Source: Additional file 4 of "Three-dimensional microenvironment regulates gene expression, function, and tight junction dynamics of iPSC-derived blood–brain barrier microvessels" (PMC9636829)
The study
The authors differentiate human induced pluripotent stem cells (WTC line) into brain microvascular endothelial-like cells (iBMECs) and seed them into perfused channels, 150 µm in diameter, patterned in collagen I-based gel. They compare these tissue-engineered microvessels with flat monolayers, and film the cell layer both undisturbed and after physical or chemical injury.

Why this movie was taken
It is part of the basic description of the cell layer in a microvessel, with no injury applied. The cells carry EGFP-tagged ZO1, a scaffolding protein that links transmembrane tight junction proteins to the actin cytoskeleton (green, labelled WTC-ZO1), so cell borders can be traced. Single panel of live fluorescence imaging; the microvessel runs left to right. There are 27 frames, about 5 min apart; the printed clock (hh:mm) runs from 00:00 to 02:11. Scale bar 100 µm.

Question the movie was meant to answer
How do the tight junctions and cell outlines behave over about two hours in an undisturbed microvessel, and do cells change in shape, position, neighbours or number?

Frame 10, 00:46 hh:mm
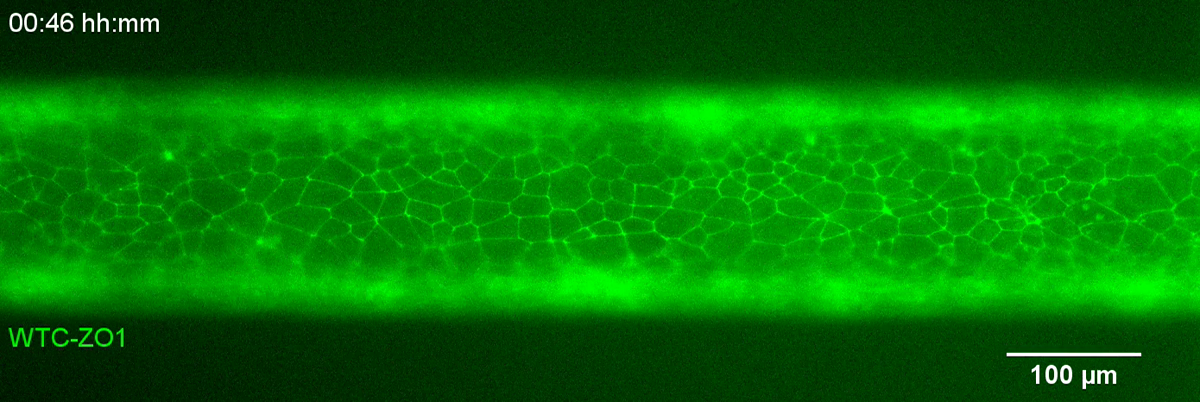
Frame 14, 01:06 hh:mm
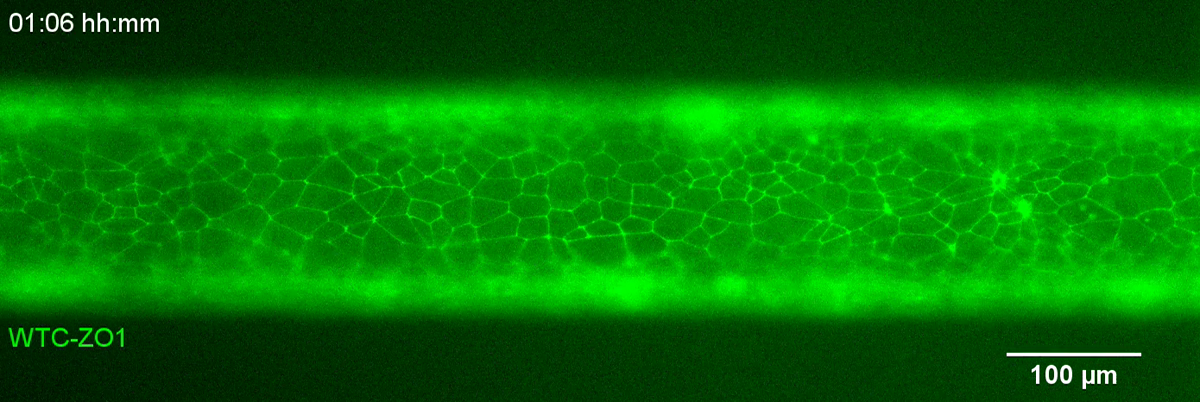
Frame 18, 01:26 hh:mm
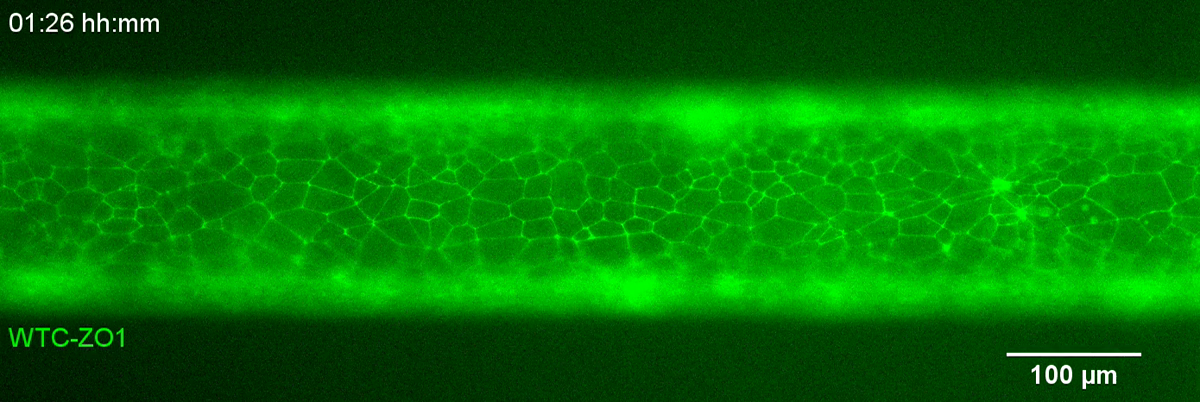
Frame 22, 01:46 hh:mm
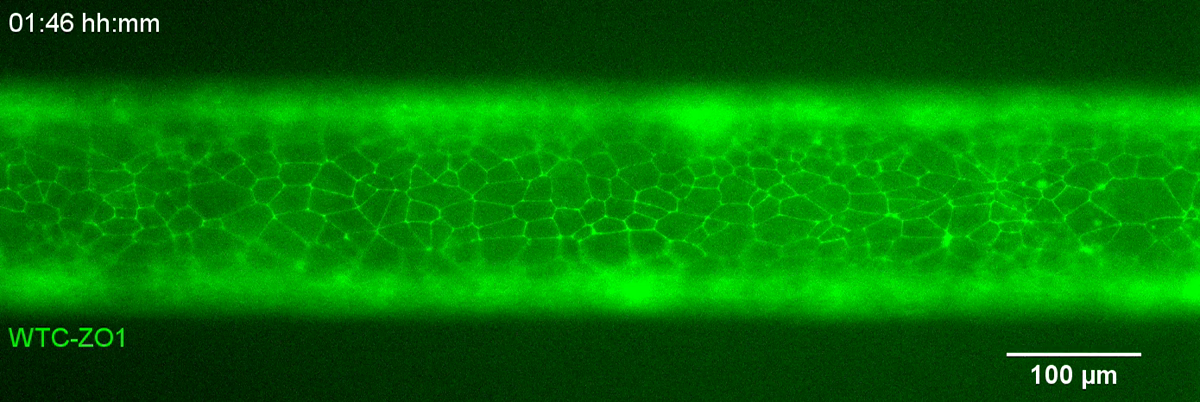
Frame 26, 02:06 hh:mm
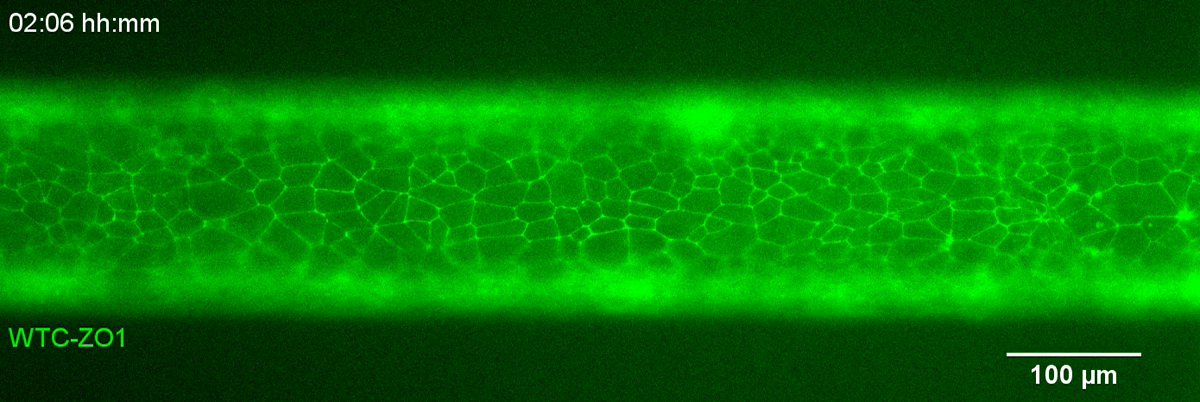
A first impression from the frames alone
Probable cell losses cluster, and touching cells go in sequence. Frames: most outlines that disappear lie in one right-hand patch. A tiny cell (frames 8-9) and its direct neighbour (9-10) collapse into one rosette. A broad cell just up-slope follows (11-14), then two touching small cells near the lower side wall (13-14 and 20-22), and another cell beside the old rosette (24-27). Most of the sharp sheet stays unchanged, so this does not look like random background turnover. Inference: one closure may load tension on neighbours or signal to them and lower their threshold for leaving. Alternatives are a locally crowded, damaged or light-stressed patch. In other epithelia, dying cells send signals to neighbours that usually protect them for a time, so loss of adjoining cells within minutes to tens of minutes would be notable. The sample is small and comes from one vessel.

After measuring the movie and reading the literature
Dying vessel-lining cells disappear in one small patch
In one uninjured lab-grown brain vessel, six of the nine cells seen to collapse out of the lining over two hours came from one roughly 0.1 mm stretch, including cells that had been touching, but one vessel cannot show whether one loss caused the next or the patch was already unhealthy.

What is missing comes first: this is one vessel, with no stain for death, and no second undisturbed movie to test it on. The one other movie shows a laser wound and is too blurred to help.

An undisturbed iBMEC microvessel should lose few cells, about 0.4% per hour. Here nine outlines collapse among about 222 in 131 minutes, where that rate predicts about two. Six of the nine lie within about 93 µm of the vessel's length.

The reader's sequence is there. A tiny cell closes at frames 8-9 and its neighbour forms a bright rosette at 9-11. A nearby broad cell, not touching either, shrinks from 997 to 63 µm² between frames 7 and 13. Two touching small cells go at 13-14 and 20-22. A cell that had bordered the first pair collapses at 25-27, its identity partly traced by eye. Bright bodies leave both rosettes, suggesting shedding into the lumen. The rosettes resemble the paper's apoptotic example; death here is inferred.

Two corrections matter. Three of the nine losses lie elsewhere, two of them earlier; a check of every automatic candidate added none. And the patch is not measurably more crowded than a region that loses no cell.

Against random removal, losses are too close: four pairs under 25 µm where 0.7 are expected (p=0.005). This is fragile. Merging the two touching pairs gives p=0.09-0.35, mean nearest-neighbour distance gives p=0.055 with all nine, and the patch was noticed before it was tested.

The causal reading, that one closure tips its neighbours, is untested. Closeness in space does not go with closeness in time (Knox p=0.20), with little power. The broad cell was already shrinking when the first pair collapsed, and one lost cell held a bright spot from the first frame. These favour a shared weakness. Of about ten cells bordering the first pair, one is seen to go later, but two small ones become untraceable, so the hazard cannot be measured. Laser wounds do not raise whole-vessel apoptosis. A stage shift and ten-minute gap precede the first right-hand loss, an unresolved confound.

The paper measures neighbours' shape and speed (Figs 4, S9, S10); nothing I read or viewed asks whether they die. Clustered apoptosis beyond a random null is known in Drosophila epidermis (PMC11472926). What remains new is a candidate cluster in one human iBMEC tube.

Decisive tests: map losses over the seven control vessels, and kill single cells while imaging caspase and ERK reporters in neighbours.

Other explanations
1. Neighbour-triggered loss (tension or death signal), 0.2. For: A then B within about 10 min; E touches D; F bordered B. Two small cells touching A, near (1010,200) and (1027,197), also become untraceable at f10-11; if lost, contagion gains. Against: D-to-E about 40 min, B-to-F about 70 min; C touches neither A nor B; about ten cells bordered A/B at f8 and only F is seen to go later, though only three others are clearly traceable and the lower ones are blurred (by eye); laser wounds do not raise the whole-vessel apoptosis rate (p=0.414; Fig. S12A).
2. Chance plus double counting, 0.2. For: p=0.09-0.35 with pairs merged; post-hoc patch. Against: separate outlines before collapse.
3. Handling or light, 0.1. Stage/focus jump of 5.9 px at f5-6, extra frames at 00:29, 00:30, 00:32, then a 10 min gap in which A collapsed (printed clock). Against: the whole field was handled alike; both left losses began before the jump. Light dose not testable.
4. Focus artefact or drift: rejected; adjacent outlines stay sharp while rosettes form and bodies depart.

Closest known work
Nearest opened: PMC11472926 (passages): Drosophila larval epidermis switches from isolated to clustered apoptosis when ERK pulses around dying cells fail, tested against random-removal simulations. Same: losses of neighbours compared with a random null. Differs: programmed tissue removal in fly, clusters of 3 or more, many animals, mechanism tested. Left as new: a candidate cluster in one undisturbed human iBMEC tube, without mechanism.
PMC10108703 (opened, passages): EGFR-mutant fly embryos, one extrusion starts a cascade; mutant and catastrophic.
PMC9636829 (source, opened): single collapses, no clustering.
PMC5543552 (opened, passages): apoptosis and proliferation of related dhBMECs under shear; no clustering in passages read.
PMC8590049, PMC11308913, PMC9499537 (abstracts only): apoptotic stress or dying cells evoke FGF/ERK signals; PMC8590049 reports protection of neighbours.

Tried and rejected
Bright-blob list swamped by normal vertices; peak contrast >0.27 over time recovers both rosettes, D/E and the three outlying losses but misses F, so a faint loss elsewhere could be missed.
First adjacency test mis-assigned A, D, E (tiny cells merged) and gave p=0.12 for touching losses; replaced by hand-placed centroids.
Lost-track list: 19 calls, C real, the other 18 inspected and not seen to collapse.
Crowding as cause: not supported.
Interior-spot search: insensitive.
Earlier statement that most rosette neighbours survive: withdrawn to what could be traced.

